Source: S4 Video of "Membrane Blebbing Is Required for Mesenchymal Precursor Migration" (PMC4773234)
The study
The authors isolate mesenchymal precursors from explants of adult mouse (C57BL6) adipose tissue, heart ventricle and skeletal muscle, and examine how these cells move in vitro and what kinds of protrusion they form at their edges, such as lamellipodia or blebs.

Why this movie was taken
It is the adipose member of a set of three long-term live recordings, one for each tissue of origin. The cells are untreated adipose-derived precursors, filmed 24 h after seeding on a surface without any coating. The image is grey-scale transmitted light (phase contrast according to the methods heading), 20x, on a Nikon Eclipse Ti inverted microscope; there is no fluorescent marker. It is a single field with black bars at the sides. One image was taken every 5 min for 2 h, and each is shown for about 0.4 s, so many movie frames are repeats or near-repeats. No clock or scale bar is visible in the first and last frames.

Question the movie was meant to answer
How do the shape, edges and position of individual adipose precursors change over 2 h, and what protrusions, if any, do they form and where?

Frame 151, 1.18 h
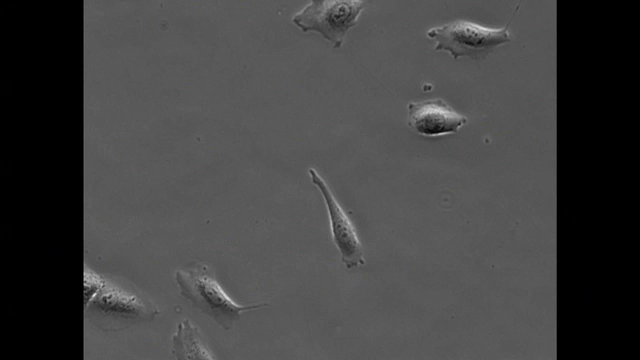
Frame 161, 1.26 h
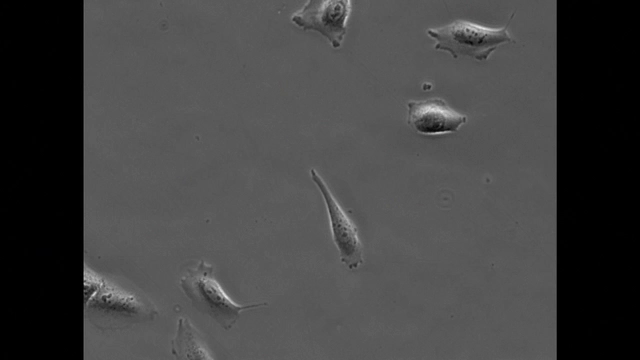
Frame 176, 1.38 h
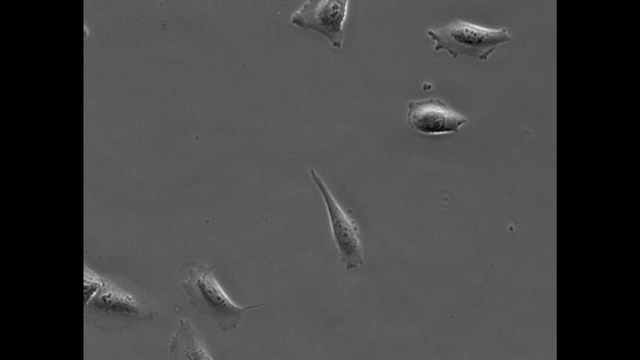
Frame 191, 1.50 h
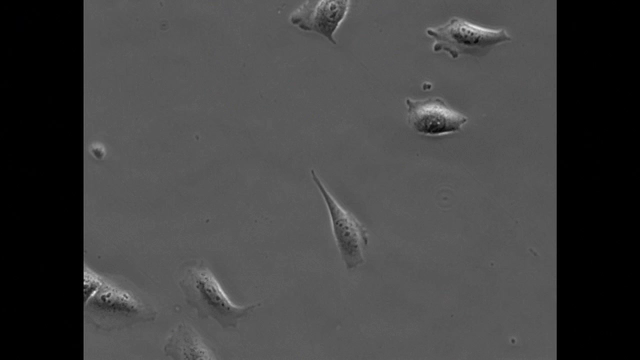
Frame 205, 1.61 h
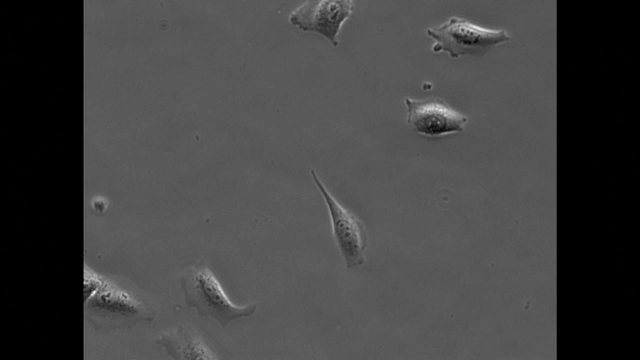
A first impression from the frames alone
The spindle cell builds a second rear anchor before it drops the first, and turns in doing so. Seen: while the thin tail stays fixed, the lamella along the cell's lower side forms its own corner next to the tail base (visible by about 1.26 h), the space between corner and tail fills as a web or foot (about 1.60 h), then the tail disappears (by 1.81 h) and the new corner becomes the narrow end. The long axis is much steeper at the end than at the start. Inferred: rear release is not a plain detachment but a hand-over of load between adhesions, and the position of the new anchor sets the turn. This also explains the short-lived 'foot' better than a second protrusive front. It is one cell and one turn.

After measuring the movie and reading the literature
Crawling cell keeps two rear points, drops one
In one crawling fat-tissue precursor, the back of the cell holds a thin tail and a second pointed corner side by side for about 50 minutes, and the cell body swings toward the corner, doing about half of its turn before the tail even begins to shorten.

The tests that the causal claim needs, adhesion at the corner and force before release, cannot be run on this unlabelled movie. The test that can be run, the timing of the turn, speaks against tail release as its start. What remains is a sequence of shapes.

A fibroblast-like cell that crawls must let go at the back. The first reader proposed that one adipose precursor builds a second rear anchor before dropping its first, turning as it does so.

The movie holds 26 distinct images, 5 min apart. Background marks are stable to about 1 px after 60 min, apart from 3 px at 70 min, though a debris clump moves 6 px. The lower spindle cell starts with a broad underside lamella. By 40-45 min its flanks have receded and left a cusp, which stays within a few pixels from 55 min on. The thin tail tip stays put until about 85 min, draws in over 90-110 min and is gone at 115 min. The two points overlap for about 50 min. A web fills the notch at 85-100 min, then recedes, and the cusp is left as the rear.

The axis is about 19 degrees until 45 min and about 60 at the end. By three measures, 46-61% of the turn is done before the tail starts to shorten, and 78-86% by the last image with a tail. I first supposed that the front drove this. Tracking both ends of the bright ridge says otherwise: between 40 and 85 min the rear end moves about 18 px toward the cusp side and accounts for about 15 of 20 degrees, the front for about 5. So the body leaves the tail for the corner while the tail is still attached. This is compatible with a hand-over, but shortening of the ridge as the tail thins contributes, and load is untested.

Counts limit the claim. An earlier corner was present in 3 of 4 cells with a rear release. The top cell has a fixed lower corner before its right rear collapses, but the frame cuts it, so its turn cannot be measured. The top-right cell keeps its lower corner, loses its upper fibre and shifts only about 5 degrees. The middle cell snaps its rear between 50 and 55 min with no visible earlier corner. Three other movies gave no clear case.

The source paper describes these videos only as blebs and lamellipodia at the leading edge; the figures opened are stills and bleb or migration counts. Abrupt retraction of narrow fibroblast tails is established. This is a small new case of a known kind.

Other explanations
1. Hand-over of load, with the corner as new anchor that permits release and sets the turn (first reader; about 20%). For: order corner, body shift, web, tail loss; rear-led movement toward the corner; corner first in 3 of 4 cells. Against: load never measured; 46-61% of the turn precedes any tail shortening; the top-right cell has corner then release with only about 5 deg change; the middle cell releases with no visible earlier corner.

2. Cusp and tail loss are independent results of retraction (about 15%). For: long overlap with no change in the tail, and cusps are common in this field. Against: the body's rear shifts to the cusp and the web fills as the tail shortens.

3. Front-led swing about a passive rear (about 5%). For: the front end rises and gives about 5 of 20 deg before 85 min and 9 of 24 deg later. Against: the rear end gives more in both periods.

4. Foot as a second protrusive front (about 4% as whole explanation). For: it widens at 85-100 min. Against: it recedes within 5-10 min.

5. Artefact of drift, focus or repeated frames (<1%). Against: distinct images only; three axis measures agree; the change exceeds the possible drift.

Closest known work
Nearest opened: PMC10881163. Same: states that fibroblasts make transient protrusions and abrupt retractions of a narrow tail, often apparently passive through adhesion release. Differs: subject is Cdc42 in keratinocytes; the passages read show no second rear corner. Left as new: only the time order of corner, body shift and tail loss in one cell, with an earlier corner in 3 of 4.
PMC6584639 (opened): cites Theisen et al. 2012, whose title links directional persistence to Kif1C-mediated stabilization of trailing adhesions; Theisen not opened. Differs: tail stability, not corner-then-tail order.
PMC7463699 (abstract only): FAK and stabilization of the rear in spreading fibroblasts.
PMC8391736 (abstract only): NM II and inward-curved actin arcs on patterned substrates.
PMC6863396 (abstract only): membrane tension and rear retraction in 3D.
Ten keyword searches of open papers found no exact match, which is a limited test.

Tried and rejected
Front-led turning: my own first inference, rejected after tracking both ridge ends.
Turning of the top cell: it looks reoriented by eye, but its mask is cut by the frame edge and its angle is noisy, 171 deg to 9 deg past horizontal, so it is not counted as a turn.
Debris clump as sole drift reference: disagrees with the background marks; absolute positions before 60 min are uncertain by several px, which also limits the 40-60 min part of the ridge-end test.
Whole-cell mask angle: follows the ridge but reaches only 50-53 deg at the end because of faint lamella.
Automatic tail tracing: loses the faint fibre.
S6 tail-bearing cell: confounded by contacts.
Adhesion and force tests cannot be run on these movies.

